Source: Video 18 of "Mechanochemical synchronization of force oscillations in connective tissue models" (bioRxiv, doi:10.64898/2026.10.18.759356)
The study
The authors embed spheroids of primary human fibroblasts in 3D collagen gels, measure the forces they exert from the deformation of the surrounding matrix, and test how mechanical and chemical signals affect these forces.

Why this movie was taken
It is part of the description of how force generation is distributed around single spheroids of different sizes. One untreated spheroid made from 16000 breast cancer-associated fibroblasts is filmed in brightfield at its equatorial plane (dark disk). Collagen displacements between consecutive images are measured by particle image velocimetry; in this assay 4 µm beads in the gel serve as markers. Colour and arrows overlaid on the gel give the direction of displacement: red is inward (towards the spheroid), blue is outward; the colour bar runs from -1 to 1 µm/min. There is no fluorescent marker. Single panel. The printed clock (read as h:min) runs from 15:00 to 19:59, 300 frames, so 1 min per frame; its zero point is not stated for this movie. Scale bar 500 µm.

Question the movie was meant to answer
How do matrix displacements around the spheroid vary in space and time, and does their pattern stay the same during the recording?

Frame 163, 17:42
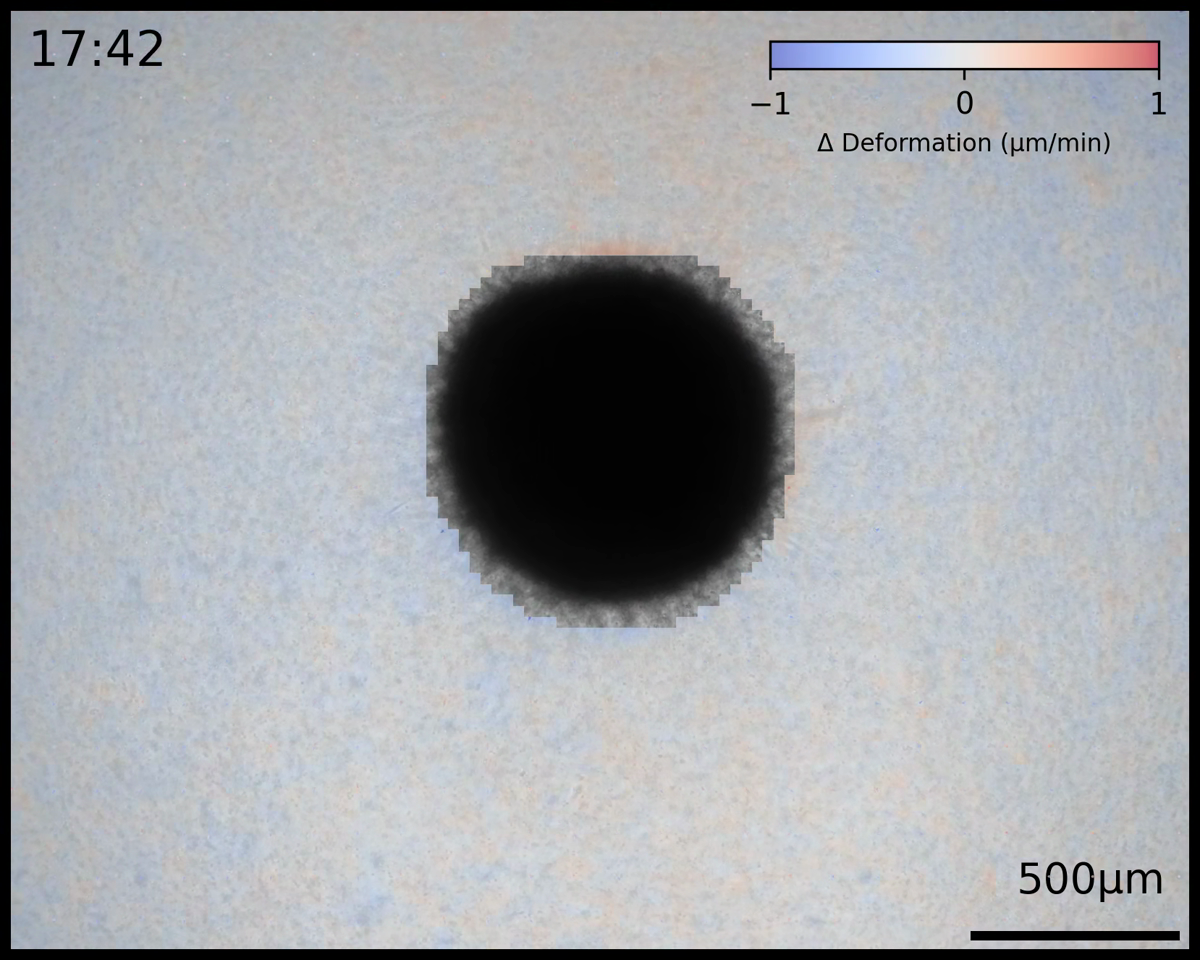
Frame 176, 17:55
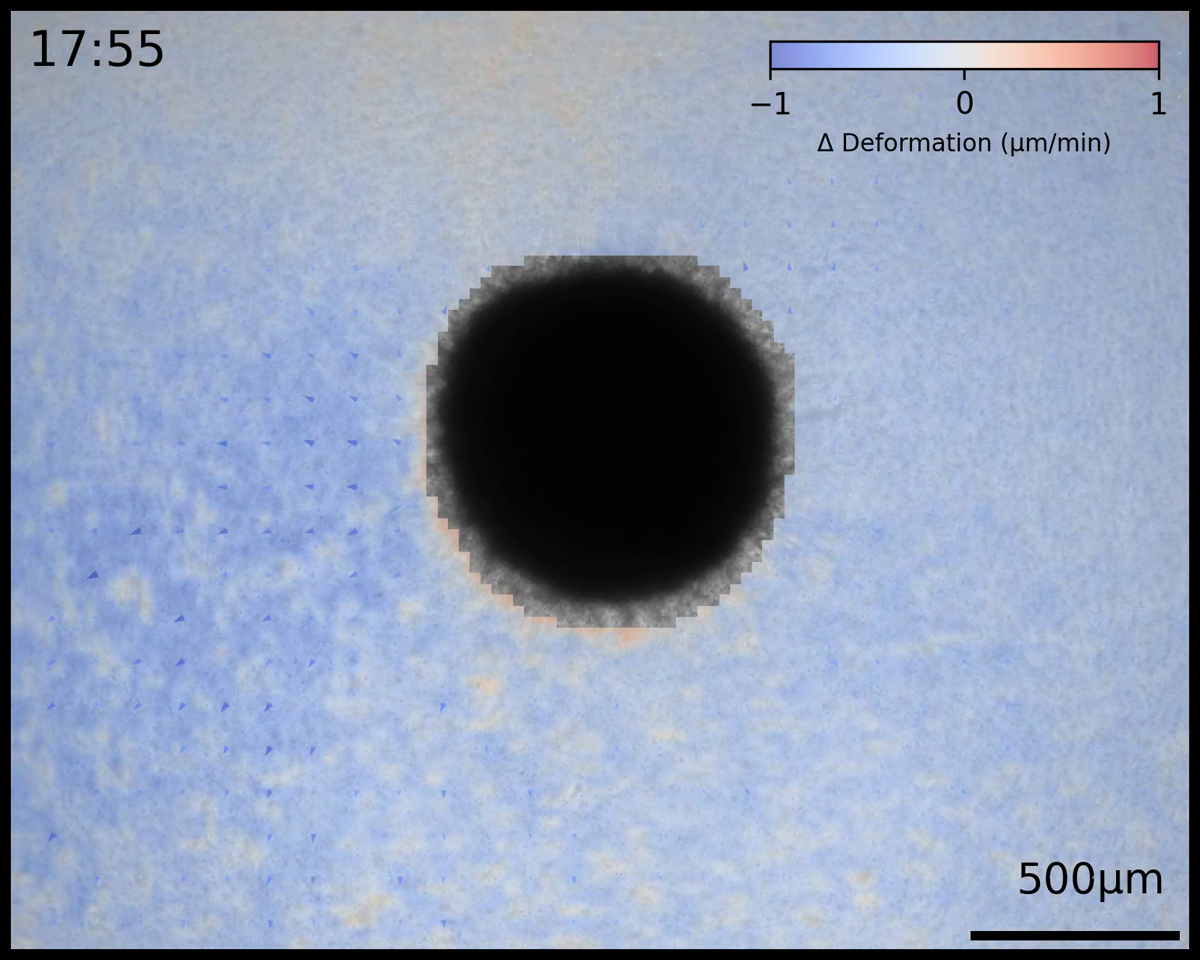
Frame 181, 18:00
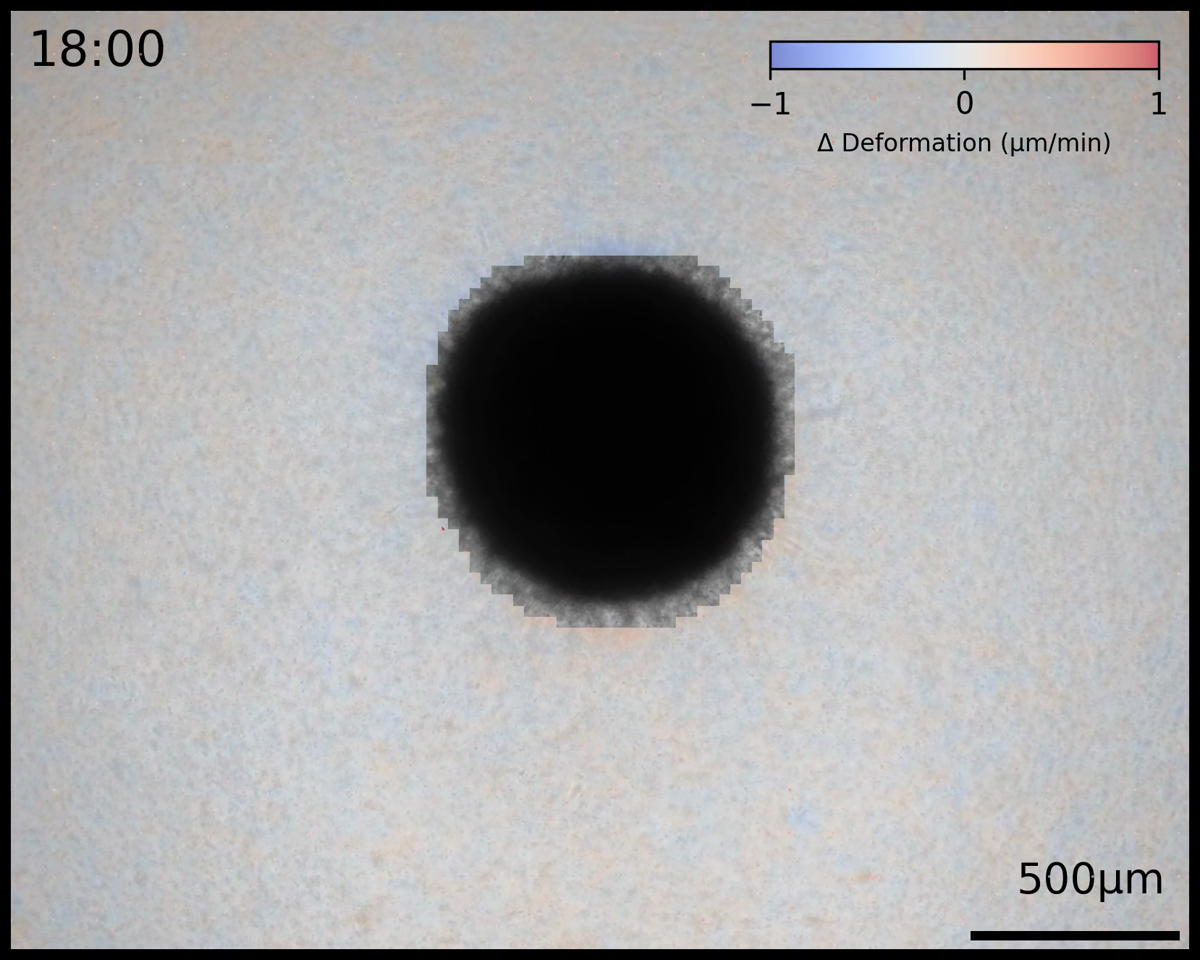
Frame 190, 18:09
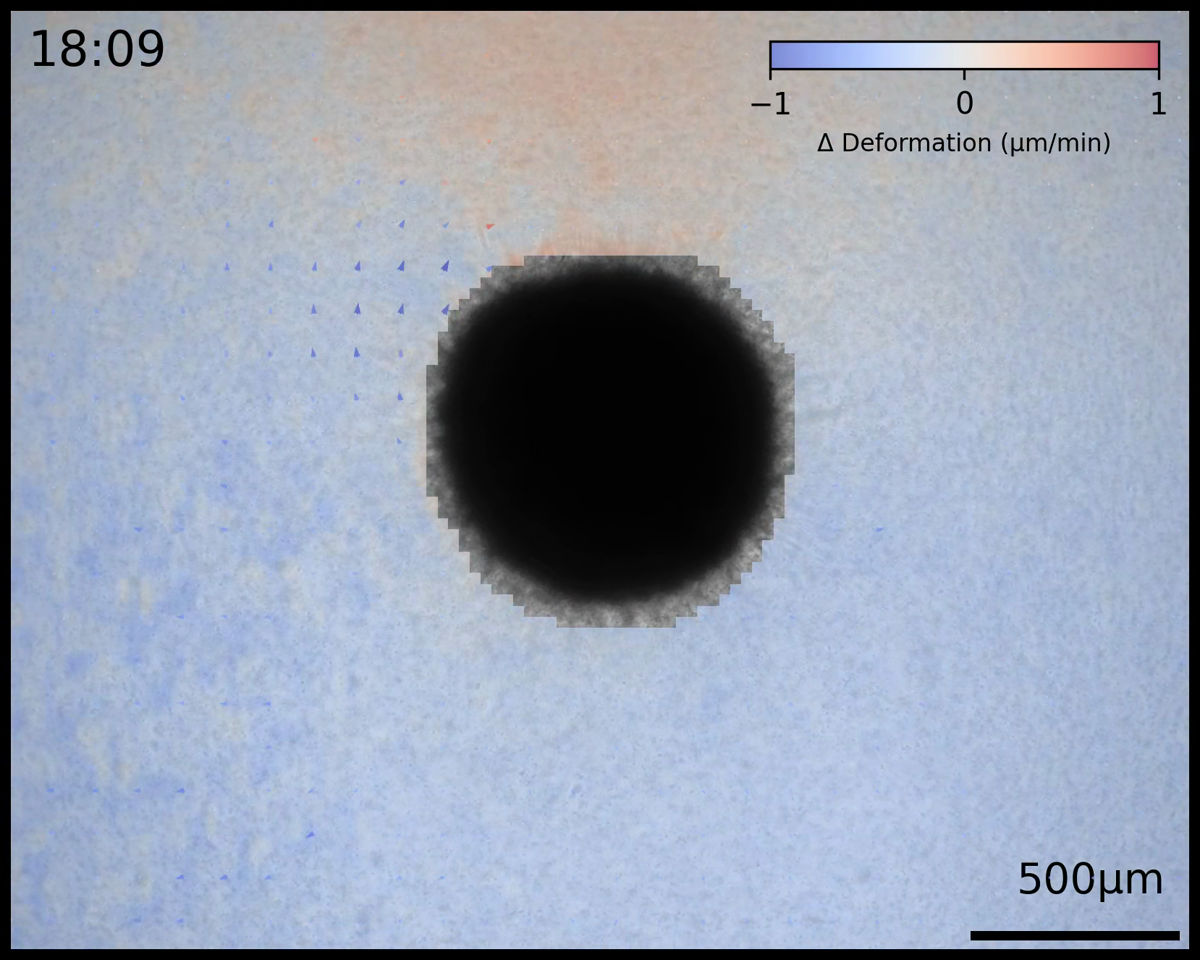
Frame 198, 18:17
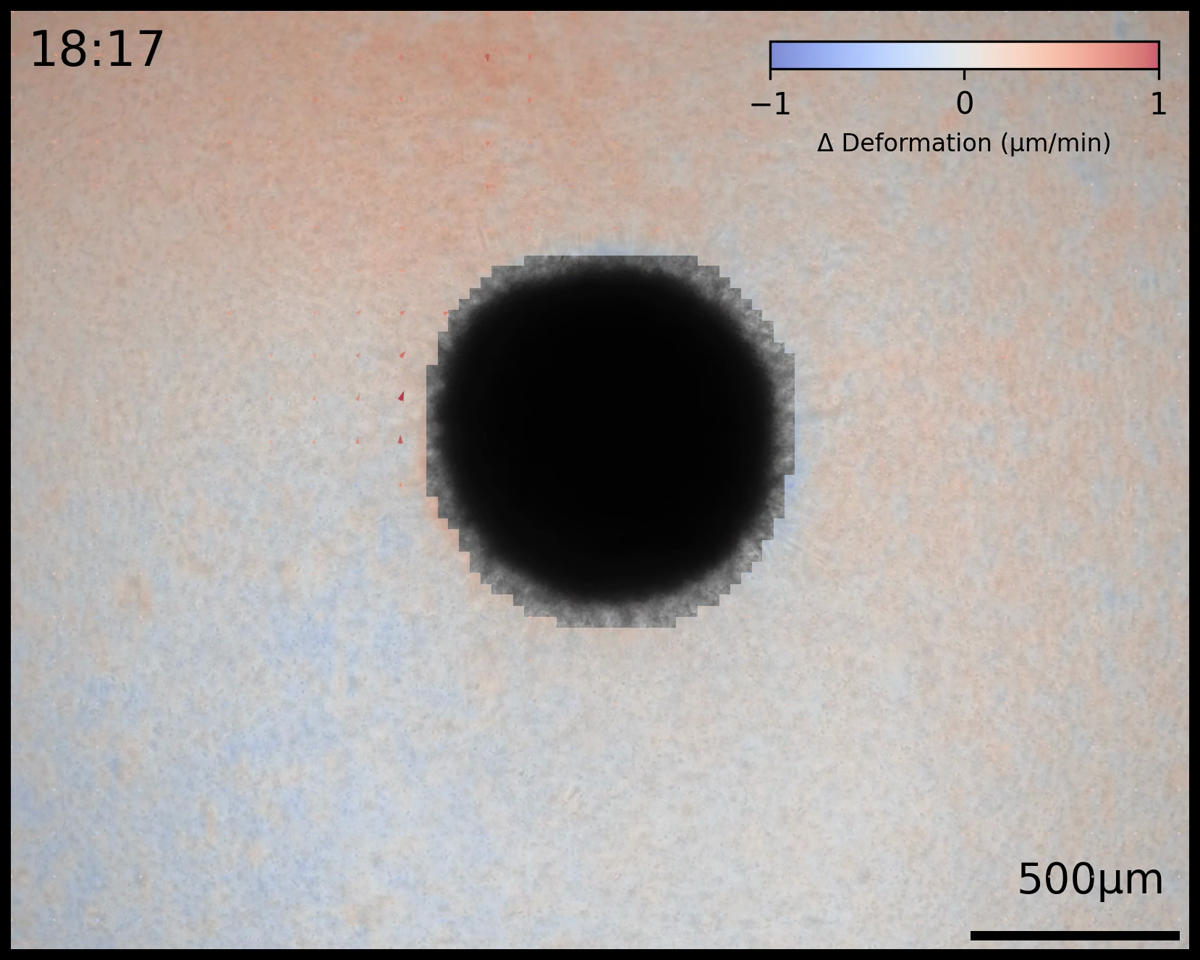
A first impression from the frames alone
A premature pulse converts two-way beating into a one-way rotating contraction, like induction of re-entry. Seen: earlier recoils are 17-22 min apart. After the 17:52-17:54 surge, the next pull appears beyond the favoured pole at 18:04, only about 10-12 min later. It travels one way to the other flank by 18:07, with outward motion behind it (18:07, 18:09). Just before, at 17:59, outward motion still lingers, mottled, on the side away from the direction the front takes. Established: in excitable tissue, an early beat that meets a region not yet recovered can be blocked on one side and start re-entry. Inference: an early firing met unrecovered fibroblasts on that flank, so only one front survived. Unexplained: the early pulse starts where contraction arrived last, which should be the least recovered place.

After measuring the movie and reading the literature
Contraction switches from beating to one-way circling
A ball of fibroblasts that squeezed its gel about every 20 minutes fired one pulse early, and from that pulse on a single contraction front circled it one way about every 8 minutes to the end of the film; a second ball also began to circle, but without an early pulse, so the early pulse is not shown to be the cause.

The claim that an early beat starts the rotation cannot be tested by intervention here, and the only repeat does not support it: of two spheroids that came to rotate, one began with an early beat. What follows separates the rotation, which is seen, from its cause, which is not.

For three hours this fibroblast spheroid beats as a whole, with recoils 16.9-21.7 min apart (8 intervals). In the last such beat the pull starts at the lower pole at 17:52, climbs both flanks and meets near the top. The next recoil comes after 13.3 min, the shortest of 9 intervals. Its pull rises at 60-85 deg, beside that meeting place, and its peak then moves clockwise round the whole rim, through a faint first return, for about 14.7 laps to the end. The lap takes 7.96 min; opposite-sense amplitude is 8-10 times smaller. No counter-front of equal size appears, but a weak one is not excluded: at 18:07 the lower and left sectors pull almost together, and timed by recoil the early beat does not look one-way. My flow on raw brightfield of the same spheroid gives 7.85 min clockwise, with a margin under two-fold.

The authors report and plot the switch (Video 18 legend, ED Fig 18). I did not find there the early beat, lap period, sense or re-entry.

Re-entry fits: continuous front, sudden onset, and a speed about a quarter of the paper's value for beats at this size. The reader's sign of an unrecovered flank is absent: at 17:59 the avoided flank moves outward less than the other. Two earlier beats began beside the last-activated sector and stayed spheroid-wide. Intervals and origin were already shifting two beats before, so a slow change could explain both early beat and rotation.

The 32,000-cell spheroid turns to counterclockwise rotation near 9.5 h, about 10.8 min per lap in raw flow to 20 h. An early one-way wave there did not persist; the lasting one followed an ordinary interval. The 4,000- and 64,000-cell spheroids show no lasting sense. Rotation thus occurs in 2 of 4, one spheroid per size.

Two-way beating and circulating re-entry are both known in cardiac tissue rings (PMC7070090), and models of stretch-triggered contraction give spirals beside refractory cells. What is left as new is the non-muscle case and its measured period, sense and onset. Deciding test: local contraction at set delays after a beat, imaged every few seconds with a calcium or ERK reporter.

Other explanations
1. A slow change in excitability causes both the early beat and the rotation (35%; compatible with re-entry). For: intervals of 16.9 and 17.7 min and a moved origin (25 deg at frame 159) in the two beats before; net recoil collapses with the switch.
2. Coupled oscillators locking with one turn of phase (25-30%). For: steady period; 32,000-cell onset not early. Against: the 16,000-cell switch takes one beat from a quiet ring. Not separable at 1 min sampling.
3. Fixed one-way path or scar (10%). Against: at least the two preceding beats ran along both flanks; sense differs between spheroids.
4. Drift or display artefact (<5%). Against: m=2 content; raw-brightfield period agrees, though its direction margin is under 2-fold in the 16,000-cell spheroid; stronger in the 32,000-cell one (0.234 v 0.083).
5. Rotation of the cell ball as a whole (<5%): not tested by cell tracking.

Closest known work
Nearest opened: PMC7070090. hiPSC-cardiomyocyte rings either beat from one site with two fronts that annihilate, or carry circulating re-entrant waves that arise spontaneously; rapid pacing can induce them. Same two states; there electrical, up to 4 Hz, on a true ring. New here: the same two states and a switch between them in non-muscle fibroblasts, read from matrix force, at 8-11 min per lap.
PMC12395394 (opened): vertex model of stretch-triggered contraction; spirals form where active cells border refractory ones. Theory only.
Source paper PMC13738475 (seen in search; read as the supplement PDF): reports the transition itself.
Openings only: PMC3215707 (spiral initiation in the refractory tail), PMC7031392 (circulating waves in rings), PMC6004038 (HL1 re-entry), PMC4533242 (premature stimulus and unidirectional block), PMC8982894 (waves around mouse blastomeres).

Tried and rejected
Lingering outward motion marks the avoided flank: measured, goes the other way. Only a shortened interval starts rotation: not so in the 32,000-cell spheroid (local peaks 544, 552, 557, 568, 580, 587, 597). Starting beside the last-activated sector is enough: not so, 2 earlier beats did and stayed spheroid-wide. Edge tracking as an independent check: too noisy. Broadband direction index in Video 14: indecisive for 16,000 cells; for 32,000 cells -0.40 to -0.71 in all 10 windows after 600 min, but also -0.32 to -0.50 from 360 to 540 min, before rotation lasted, so the rise in wave-to-mean power (0.18-0.45 to 3.3-27) is the better mark; one early 64,000 window reached 0.69. Colour ratio is a monotonic proxy, not calibrated um/min. Hourly glitches and label sectors in Video 14 were interpolated.

